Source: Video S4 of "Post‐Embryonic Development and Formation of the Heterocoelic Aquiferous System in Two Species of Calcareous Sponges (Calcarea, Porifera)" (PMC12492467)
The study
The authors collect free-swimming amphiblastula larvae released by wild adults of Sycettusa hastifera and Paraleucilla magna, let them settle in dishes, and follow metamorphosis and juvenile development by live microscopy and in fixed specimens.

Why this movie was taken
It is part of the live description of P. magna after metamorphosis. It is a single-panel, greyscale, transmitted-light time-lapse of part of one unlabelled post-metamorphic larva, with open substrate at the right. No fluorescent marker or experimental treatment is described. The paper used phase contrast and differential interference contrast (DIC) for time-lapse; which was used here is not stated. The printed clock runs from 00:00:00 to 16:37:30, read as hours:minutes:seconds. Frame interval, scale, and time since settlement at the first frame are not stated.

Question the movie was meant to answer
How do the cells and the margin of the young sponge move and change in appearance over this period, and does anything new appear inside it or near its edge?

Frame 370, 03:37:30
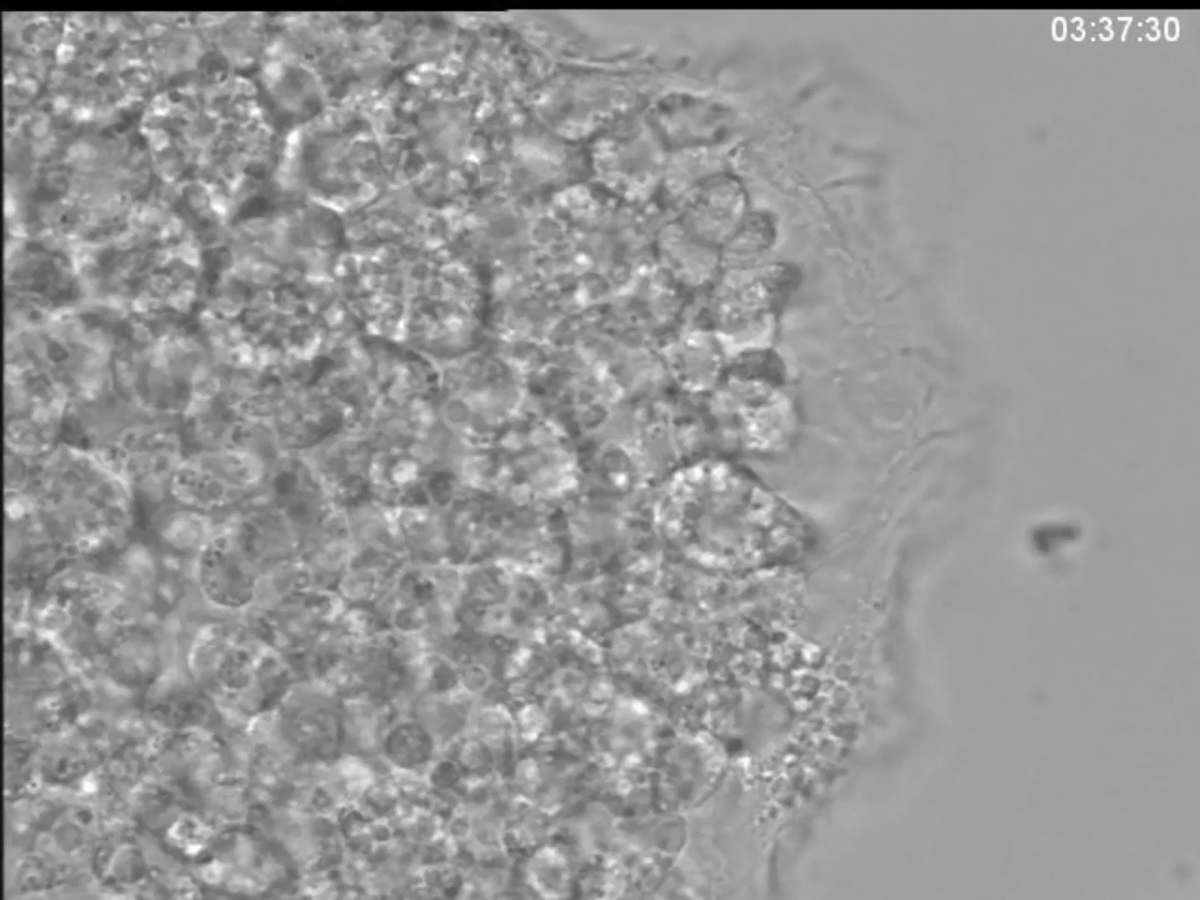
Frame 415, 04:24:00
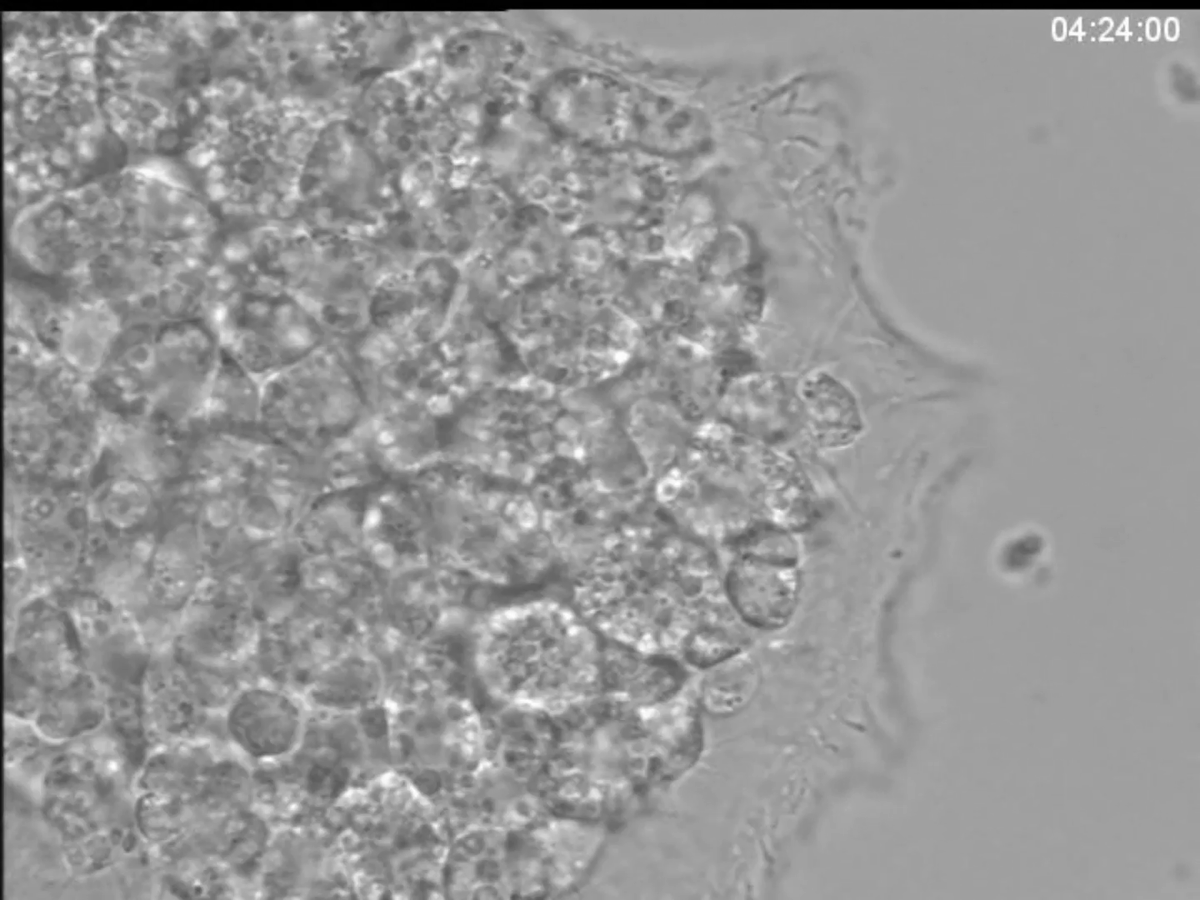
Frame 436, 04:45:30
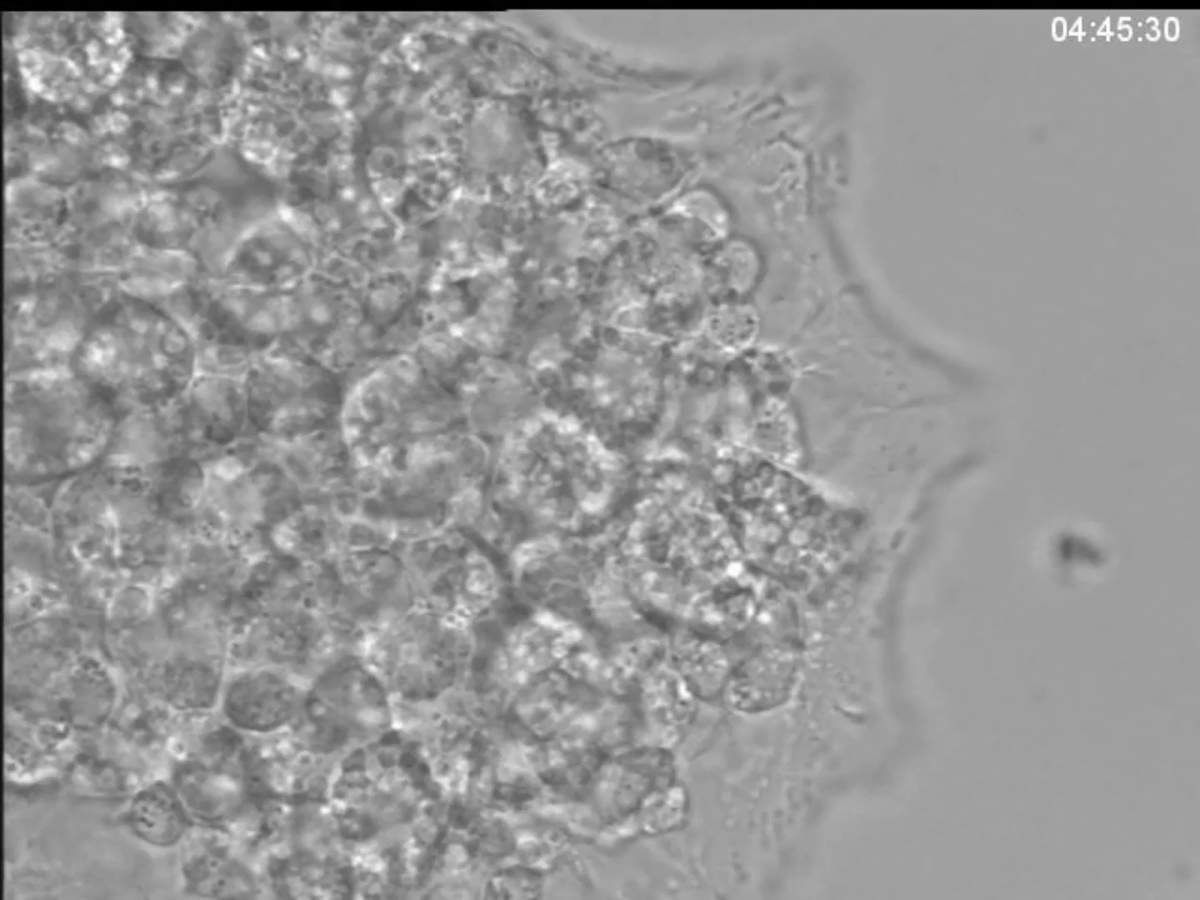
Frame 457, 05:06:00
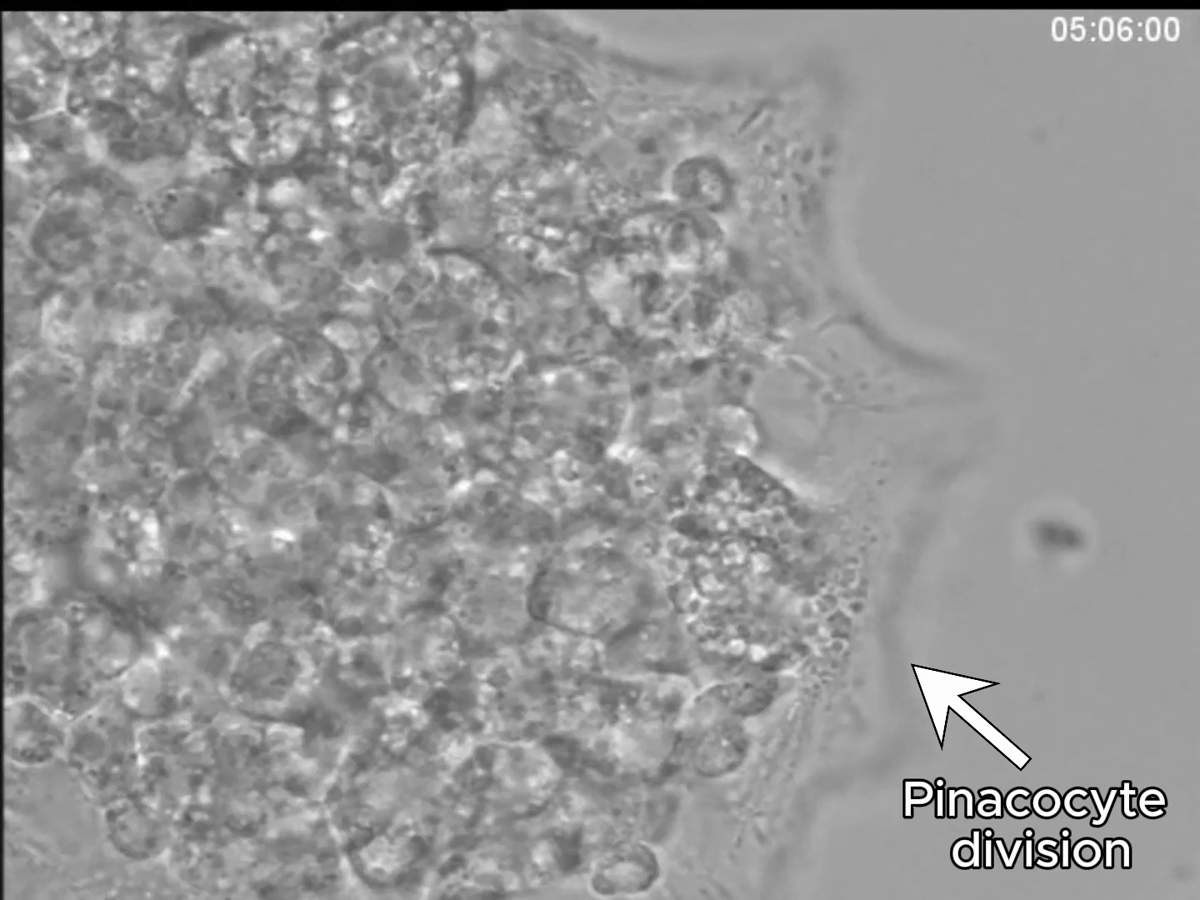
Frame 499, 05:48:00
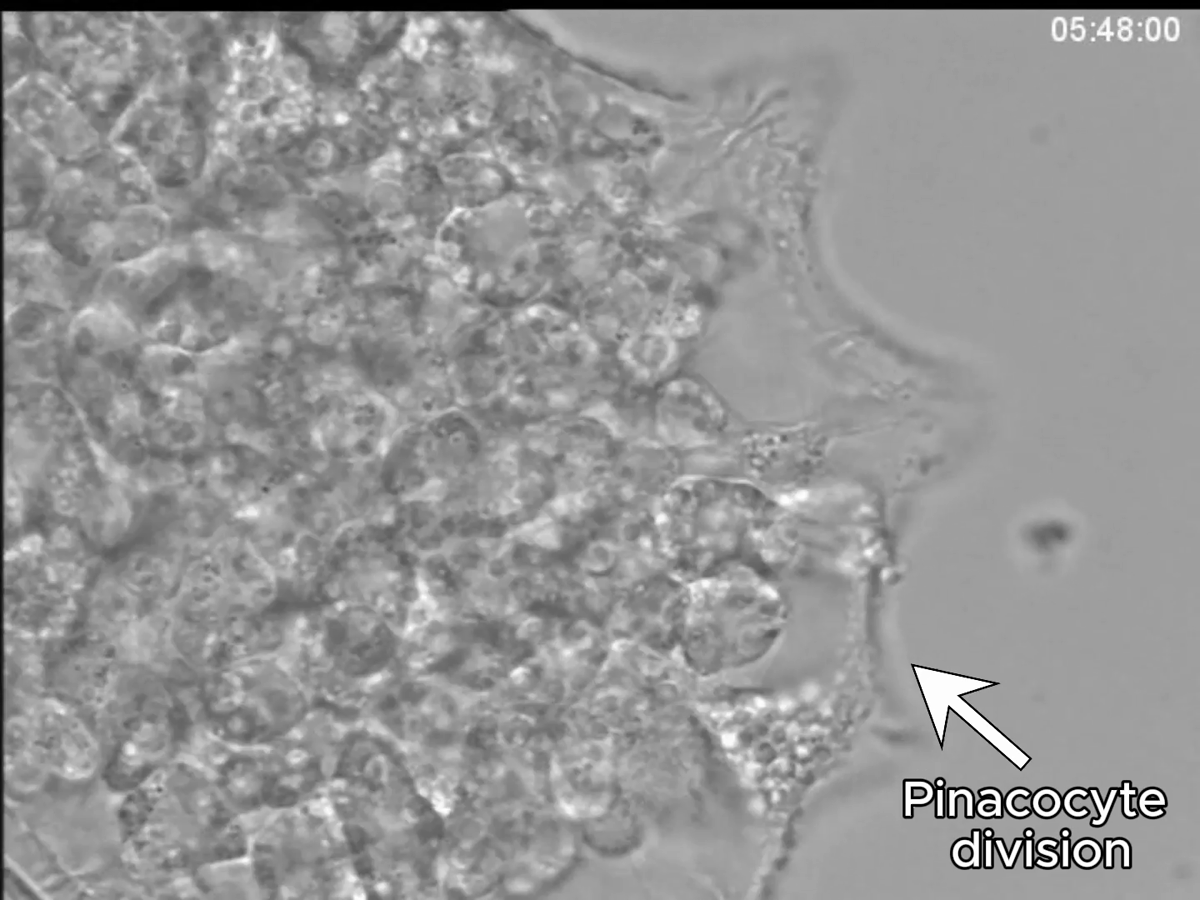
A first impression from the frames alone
Possible sorting: large granular cells become concentrated at the rim while the interior becomes finer-grained. Seen: in the first hours up to about 04:45, large vesicle-packed cells are conspicuous throughout the field, including deep in the mass. From roughly 07:00, and clearly by 12:36-16:37, the deep region looks finer and smoother, and distinct granular cells are found mainly along the rim and upper side. Inference: the constant neighbour exchange may amount to sorting by differential adhesion or motility, with future covering or mesohyl cells moving outward and probable future choanocytes staying central. Thickening of the body, a change of focal plane or consumption of reserves would give a similar look, so this is a hypothesis to count.

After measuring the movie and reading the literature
Young sponge interior loses granular cells; no sorting shown
Over about 16 hours in one newly settled calcareous sponge, conspicuous granule-packed cells become rarer in the imaged interior while they stay about as common near the edge, but no outward travel could be shown, and the paper already reports granule loss and an outer covering suggested to come from the larva's granular cells.

The test that sorting needs, following cells from deep zone to rim, could not be done: I followed none that far, and there are no stacks or labels. What follows concerns one animal.

After settling, a Paraleucilla larva becomes a flattened mass of motile cells within a thin covering. The first reader saw granule-filled cells everywhere early and mainly at the rim later. In time-concealed crops of the deep zone, 8 of 8 before 6.5 h held two to four vesicle-packed cells, against 2 of 16 later (rho -0.75); an earlier pass agreed (rho -0.55). Yet 9 of 16 and 10 of 11 later crops in the two passes still held at least one, so these cells become rarer, not absent. Rim counts do not rise (rho 0.20, p = 0.46, n = 16). Granule-scale contrast falls about half deep and about a third near the rim. The rim/deep power ratio rises from 1.4 to 2.8 but ends at 1.83. The interior becomes smoother, not finer-grained.

Sorting predicts net outward movement. Granular patches move outward no faster than others over 3-17 h (-0.33 px per 2 min, CI -0.65 to 0.00), though 3-6 h is positive (+0.95, CI 0.21 to 1.72) when tracking is poorest. A control with 72 frames detects imposed motion of 4 px in either direction at about 26% recovery; a smaller one was noisy. Fast flux would have shown; slow flux would not. Two granular rim cells or positions traced back by eye for 2-2.4 h kept to the rim.

Optics remain a rival. Substrate debris defocuses by about 02:39-03:00, and a thickening body could veil deep granules. Other movies disagree: S6 has a smooth core with granular cells around it, while S7 and Fig. 4d-e show granular cells well inside.

The paper supplies the ordinary account: granules are abundant, then decrease; the inner mass makes choanocytes; granular-cell derivatives remain as covering, with fate admittedly unproven. What is left as new is a depth-resolved count in one animal.

Verdict: a real decrease of conspicuous granular cells in the imaged interior with rim cells retained. The cause is untested; granule loss and differentiation in place plus optical thickening fit best. Sorting is not supported and, if slow, not excluded. Confocal stacks with a lipid dye and labelled larval granular cells would decide.

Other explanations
(a) Sorting with net outward movement: about 10%. The essential test, tracking individuals from deep to rim, could not be done: 0 cells followed that far. For: deep counts fall; at 3-6 h granular patches move outward faster than others by +0.95 px per 2 min (CI 0.21 to 1.72), though only 31% of windows were trackable at 3-5 h. Against: rim counts do not rise; over 3-17 h the difference is -0.33 (CI -0.65 to 0.00), and at 12-17 h -0.87 (-1.30 to -0.43). Controls: a 30-frame synthetic test was noisy (imposed 0, 1, 2, 6 px gave -0.40, 0.38, 0.39, 1.96). A 72-frame test gave 0.15, 1.18 and -0.89 (SEM 0.23) for imposed 0, +4 and -4, a symmetric response with about 26% recovery and no clear offset. So the method sees outward motion of 4 px per 2 min, but a slow drift of 1-2 px, which could matter over ten hours, is not excluded; nor are z movement or the early hours.

(b) Focal plane or thickening alone: about 20%. For: substrate debris goes from sharp to dark and blurred by about 02:39-03:00, so early views include the flat basal layer; loss of contrast through a thicker body could hide deep granules. Against as sole cause: the main focus shift comes before the decline from 4 h on, yet some granular cells remain resolvable deep.

(c) Noise or display: unlikely as cause. Empty-background power at 5-10 px is about 3% of late deep power, but nearer 10% in the 3-5 px band, so the very finest band is least reliable.

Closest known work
PMC12492467 (opened; the source, and the only paper opened): same species and movie; reports granule decrease, inner mass to choanocytes, granular cells as covering. It attributes layering to invagination. Left as new: only the depth-resolved counts and contrast curve from one animal.

PMC4782300 (not opened; search abstract): choanocyte chambers in the demosponge Amphimedon by lineage tracing; different class, has the labels missing here.

PMC8864356 (not opened; search abstract): Halisarca larval flagellated cells become choanocytes; fate question, different class.

PMC7788919 (not opened; search abstract): adhesion-based sorting in mouse stem cell aggregates; mechanism only.

Amano and Hori 1993 and Leys 2005 are cited by the source for the same calcaronean arrangement; not read.

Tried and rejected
The first texture script returned nothing; rerun sparsely. The outermost 0-100 px band mixes in hyaline margin, so 100-200 px stands for the rim; the mask dips briefly near 3 h. The first flux control suggested a negative offset; the larger one did not. Counts were blind to time but not to zone, and early frames are recognisable by texture. The rim count was scored once only. Tracking from deep zone to rim failed because cells change shape and leave focus.

